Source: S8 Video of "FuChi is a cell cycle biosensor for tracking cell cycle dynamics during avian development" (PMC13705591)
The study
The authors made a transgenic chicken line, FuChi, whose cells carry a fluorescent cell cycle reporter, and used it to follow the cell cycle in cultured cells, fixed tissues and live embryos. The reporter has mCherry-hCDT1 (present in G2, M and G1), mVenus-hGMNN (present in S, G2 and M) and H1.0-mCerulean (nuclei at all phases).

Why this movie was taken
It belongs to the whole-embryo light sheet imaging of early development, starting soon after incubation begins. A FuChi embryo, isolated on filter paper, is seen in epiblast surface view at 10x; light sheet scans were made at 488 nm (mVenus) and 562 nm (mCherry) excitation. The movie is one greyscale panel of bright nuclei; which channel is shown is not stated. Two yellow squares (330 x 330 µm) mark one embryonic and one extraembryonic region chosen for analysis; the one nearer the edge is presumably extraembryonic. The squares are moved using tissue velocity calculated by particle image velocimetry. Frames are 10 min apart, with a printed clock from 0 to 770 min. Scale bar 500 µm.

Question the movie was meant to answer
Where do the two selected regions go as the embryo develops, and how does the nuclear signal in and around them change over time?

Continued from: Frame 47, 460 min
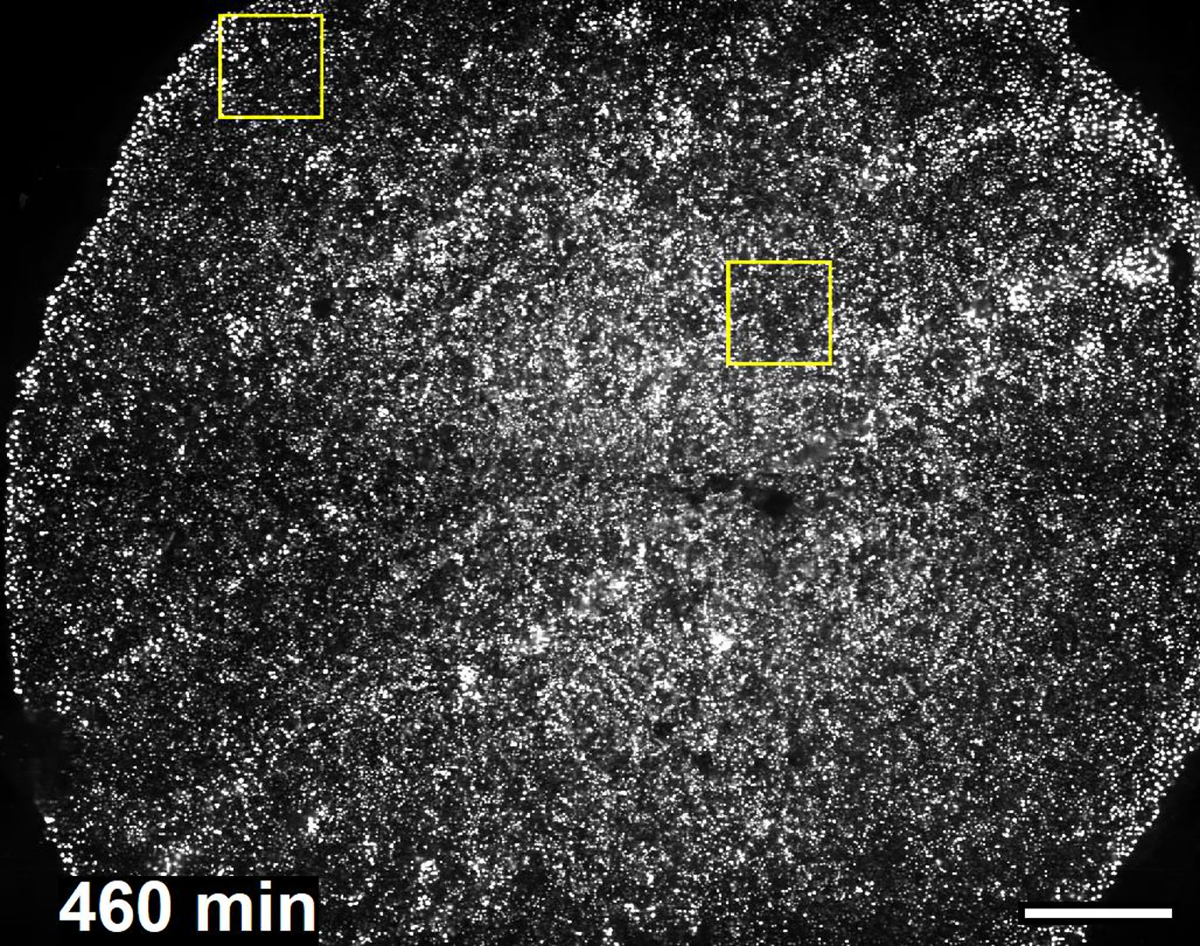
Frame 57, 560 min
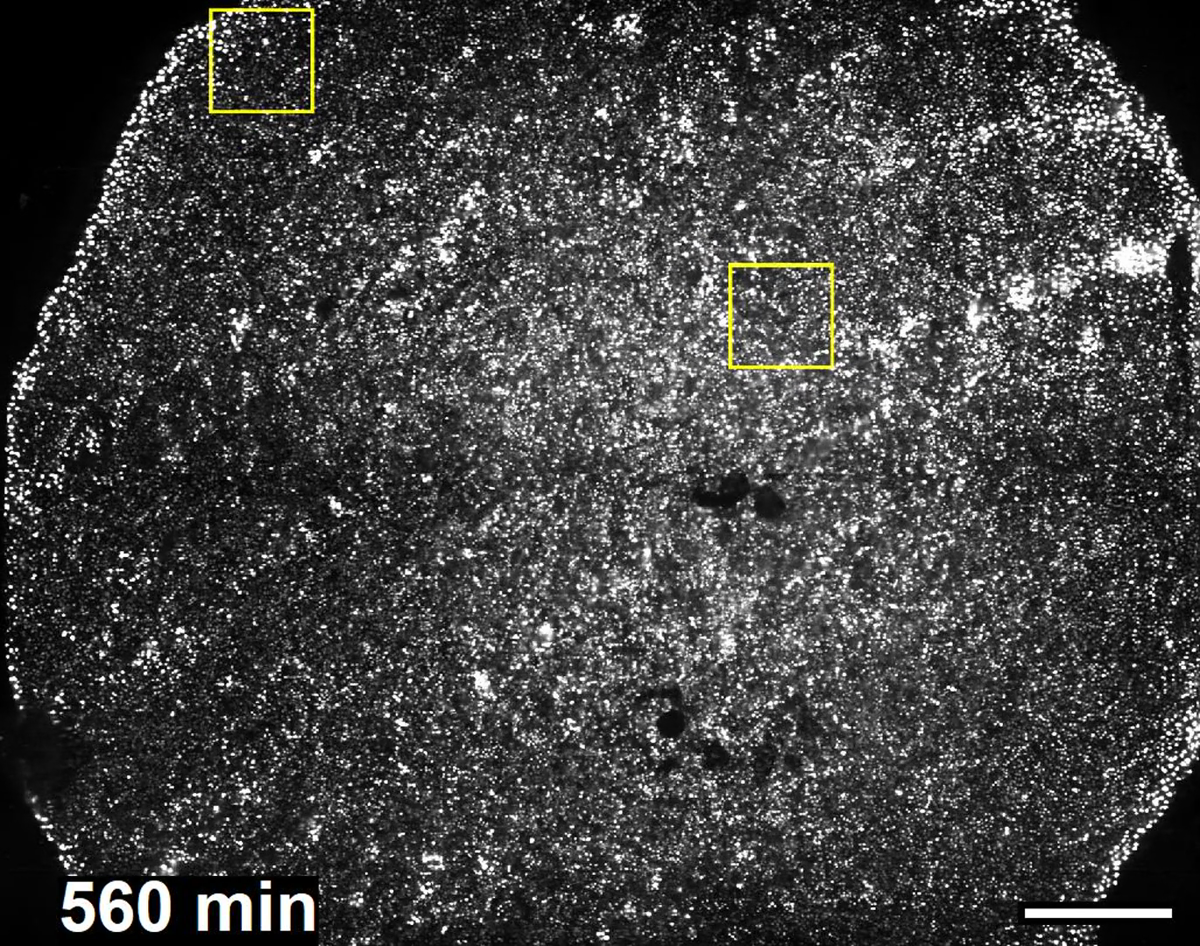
Central epiblast cells begin to circulate as two counter-rotating flows, while the blastoderm keeps spreading. From about 480 min one arm, on the far side of the centre from the embryonic square, sweeps at about 0.5 µm/min toward the convergence site and then turns inward; a slower arm on the embryonic square's side moves at about 0.3 µm/min and rotates the opposite way. Compact cell clusters are carried along the faster arm by roughly 25-50 µm. These are very probably the polonaise movements that bring mesendoderm precursors to the posterior midline in other chick embryos [PMC7511600]. No streak is recognisable.

The extraembryonic population moves about 35 µm outward and the embryonic one about 12 µm, roughly the opposite way, so they separate by another 2.5%, consistent with edge traction added to the internal flow.

The central dark spot and neighbouring slots become rounded, sharply bordered gaps up to about 100 µm across, and others open farther along the faster arm. Cells may be parting under tension or sinking out of the imaged depth; overlying opaque material is also possible.

Bright and dim nuclei still intermix. The extraembryonic square shows more fine, dim nuclei, and the close-up marks many of them with mVenus alone, so part of that population has probably entered S phase.

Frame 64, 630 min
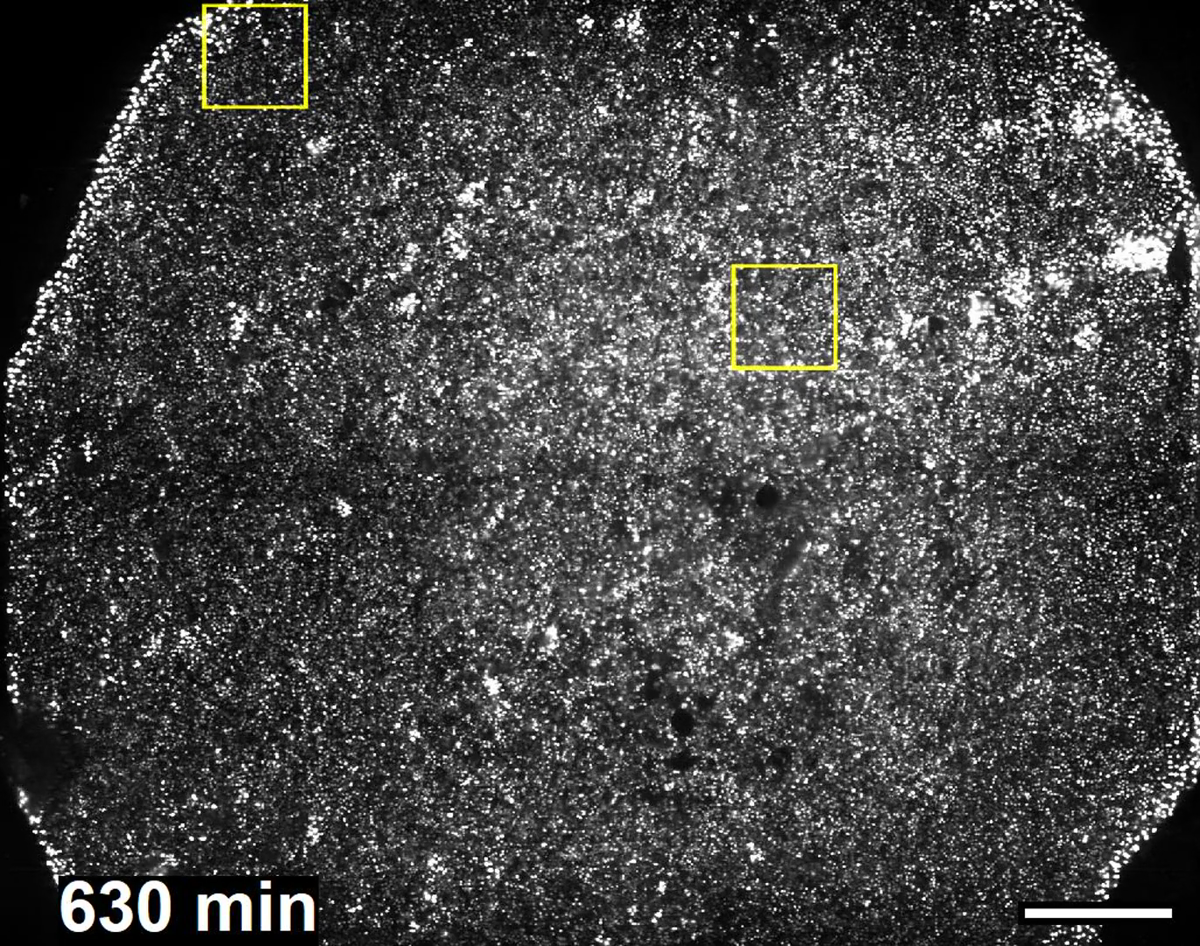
The paired epiblast vortices are now plain, and the blastoderm spreads slightly faster. The arm beyond the centre from the embryonic square runs at about 0.8 µm/min, the arm on that square's side at about 0.4 µm/min, and both turn into the convergence site in opposite senses. Between them, the tissue on the midline slows almost to a stop by about 600-640 min. Clusters in the faster arm are carried about 20-35 µm. Such flow fits mesendoderm precursors being brought to the posterior midline; no streak can be recognised, and a faint elongated mark near the centre could be a shallow fold or debris.

The extraembryonic population moves about 26 µm outward in 70 min with its advancing margin, and the embryonic one about 10 µm toward the other side, adding roughly 2% separation. The embryonic square lies at the outer part of the slower vortex, so its own drift need not come from edge traction.

Most central gaps vanish together between 600 and 610 min, and one reappears by 630 min. Cells moving at the speeds measured here could not close and reopen such gaps, so overlying material or changing depth is likelier than tissue parting.

Bright and dim nuclei remain mixed in both squares. Nuclei begin to look sparser near the centre, where focus or depth could contribute.

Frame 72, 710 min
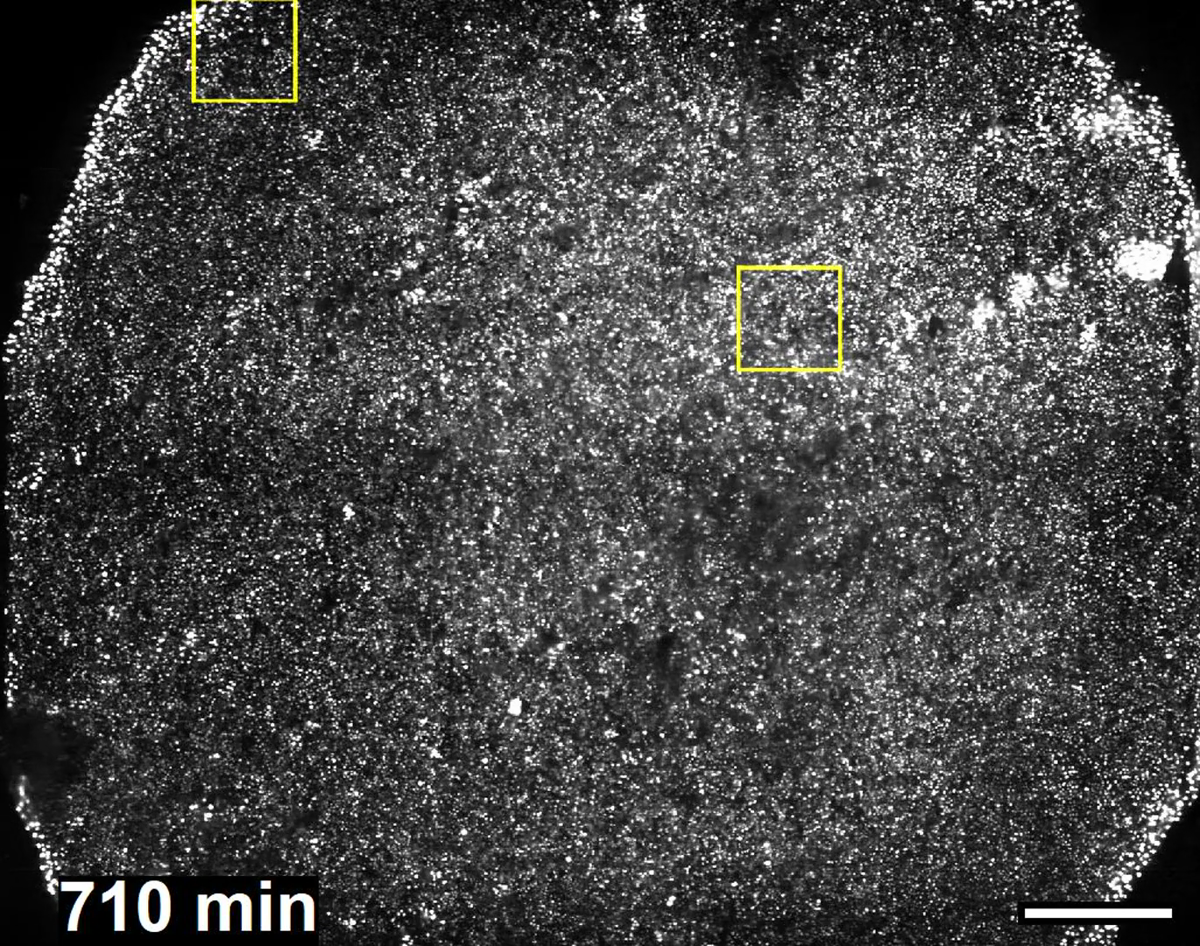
The epiblast's paired vortices strengthen and the midline between them reverses direction. The faster arm reaches about 1 µm/min, and midline cells that had been moving toward the convergence site now move away from it, at up to 0.3 µm/min by about 700 min. In other chick embryos cells run toward the posterior along the flanks and then forward along the midline as the streak extends, so this embryo has probably reached that step, although the streak itself is not recognisable here.

The blastoderm keeps expanding: the extraembryonic population moves about 40 µm in 80 min with its advancing margin, roughly 0.5 µm/min, and the embryonic population about 19 µm the other way. They separate by a further 3%, which fits edge-cell traction plus the internal flow.

One compact cluster travels nearly 90 µm along the faster vortex and tightens into a single bright body; it may be dying or shed cells carried with the sheet.

The rounded central gaps shrink and blur away by about 670-680 min, leaving a broad dim area on the midline near the convergence site. Its cells may lie deeper, as in a depression or thickening, or share a phase with low reporter; focus could also contribute. Bright and dim nuclei remain mixed in both squares.

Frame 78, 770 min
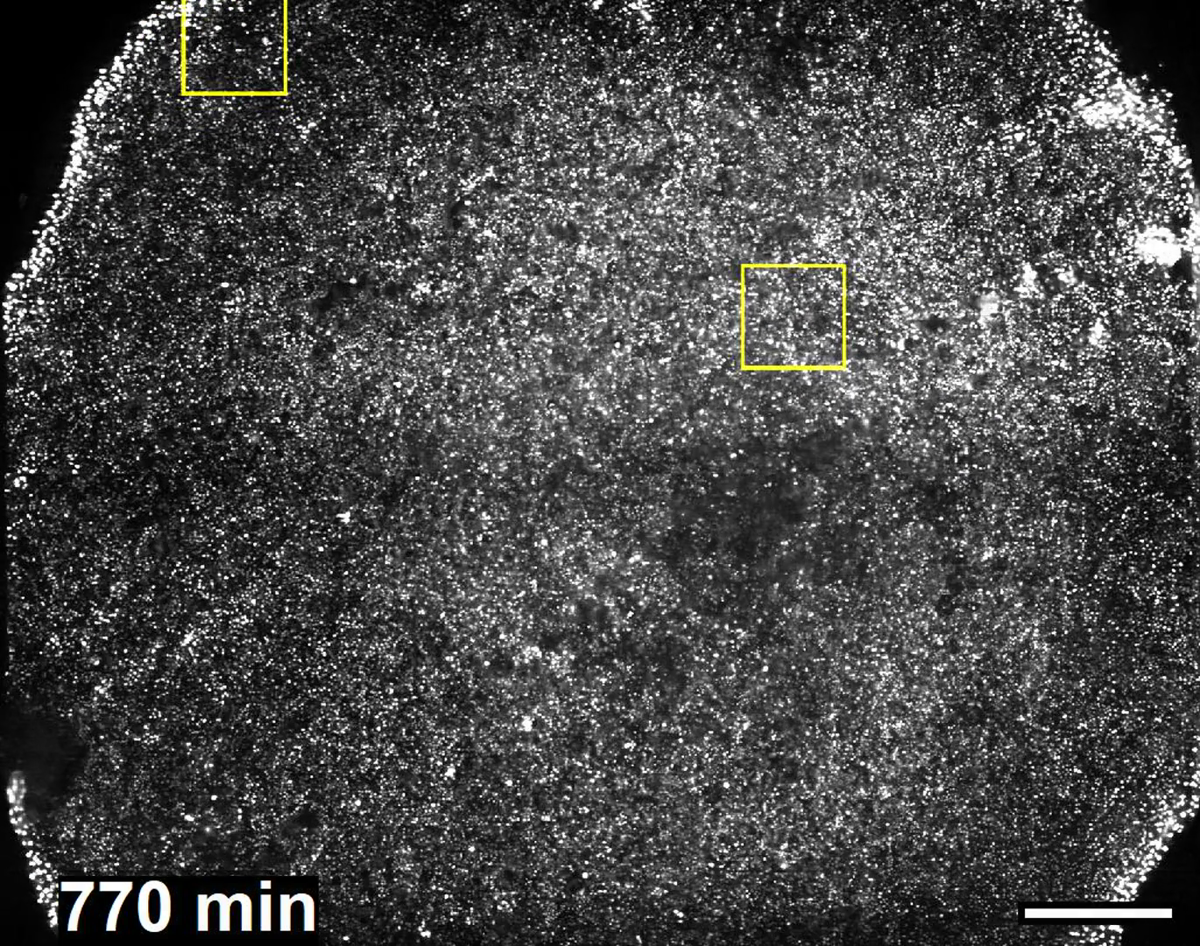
The epiblast now rotates strongly in two opposite vortices while the blastoderm's edge speeds up. Cells in the faster arm move at about 0.9-1.2 µm/min, and midline cells run back from the convergence site at about 0.5 µm/min, the pattern that accompanies streak extension in other chick embryos. A streak is still not recognisable as a distinct band.

The extraembryonic population moves about 40 µm in 60 min, roughly 0.7 µm/min, with its advancing margin. The embryonic population moves about 13 µm the other way, adding about 2.5% separation. The field as a whole enlarges by several percent, so spreading now outpaces earlier intervals; edge traction is likely, and division and flattening could contribute.

Between the embryonic square and its nearest margin, the smaller bright clusters drift outward by about 30-40 µm and some shrink, while the largest, beside the margin, moves about 75 µm without shrinking. Crowded cells may be spreading out or being shed as the sheet stretches. The lone bright body travels about 70 µm at the same speed and direction as the tissue around it, so it is carried by the vortex.

The dim area on the midline deepens further and may be thickening tissue of a nascent streak, cells lying deeper, or a low-reporter state. Bright and dim nuclei remain mixed in both squares, and the extraembryonic square is partly outside the field.

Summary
The blastoderm enlarges at its edge while its central epiblast starts the paired rotations of early gastrulation. In other chick studies, edge cells crawl on the vitelline membrane and pull the sheet outward [PMC9490332], while two counter-rotating flows bring cells to the posterior midline, where the streak forms [PMC7511600]. Here, from 0 to about 160 min, the whole sheet drifted in one direction with little deformation. Near 260 min the extraembryonic tissue turned outward, and by 360 min several margins were advancing. The extraembryonic population sped up from about 0.2 to 0.7 µm/min by 770 min, keeping pace with its margin. Central cells began to converge after about 240 min, most strongly at 400-480 min, on a site probably marking the posterior end. Paired vortices appeared from about 480 min and strengthened to the end, one about twice as fast as the other, reaching about 1 µm/min. Midline tissue between them stopped near 600-640 min and then ran back from that site, as in streak extension, although no distinct streak became recognisable. Gaps near one margin closed into bright clusters, and a midline area dimmed progressively after about 610 min.

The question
The movie answers the movement clearly and the cell cycle only in part. The extraembryonic population is carried slightly inward by whole-embryo drift until about 160-210 min, then moves outward, ending about 190 µm from its start and partly outside the field. The embryonic population moves about 100 µm in roughly the opposite direction: about 40 µm in the early drift, 20 µm in the middle, and 40 µm after 560 min, when it lies at the outer part of the slower vortex. Their separation grows about 16%, mostly after 360 min (compare 0, 160, 360, 630 and 770 min). Bright and dim nuclei stay mixed in both squares, but grey brightness probably combines both reporters and hides phase. The study's close-ups of the same squares suggest a partial population shift: nuclei marked with mVenus alone dominate at 0 min, fall by more than half by about 360-400 min as mCherry-only nuclei become common, and partly recover by about 560-600 min. So cycling is mixed but perhaps partly synchronised. Illumination, depth and detection limits leave the regional brightness changes unassigned. The close-up captions name the two squares the other way round; position at the margin supports the naming used here.

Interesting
1. Edge cells form an increasingly conspicuous rim of large, bright nuclei, beginning by about 160 min, before spreading starts, and roughly doubling in brightness by 770 min. In other work edge cells have large nuclei, may be several layers thick and show no mitosis or BrdU uptake [PMC9490332], so a thicker rim or a shared non-dividing state could explain it. I am sure of the rim, unsure of its cause. Compare both reporters with H1.0-mCerulean, add EdU, and image in depth.

2. Cells near the margin beyond the embryonic square close a gap visible at 160 min, leaving a bright cluster by about 460-560 min that persists to 770 min beside a narrow dark slit. This suggests wound closure followed by crowding or cell shedding. I am moderately sure of closure. Make small laser wounds and follow membranes, actin and a caspase reporter.

3. Midline tissue between the two vortices, near the convergence site, loses signal from about 610 min and is about a quarter dimmer than its flanks by 770 min. Its place suggests a thickening or ingressing streak; a regional cycle state or depth is also possible, and confidence is low. Optical sections, the ratio of each reporter to H1.0-mCerulean, and staining for Brachyury would test depth, phase and relation to the streak.

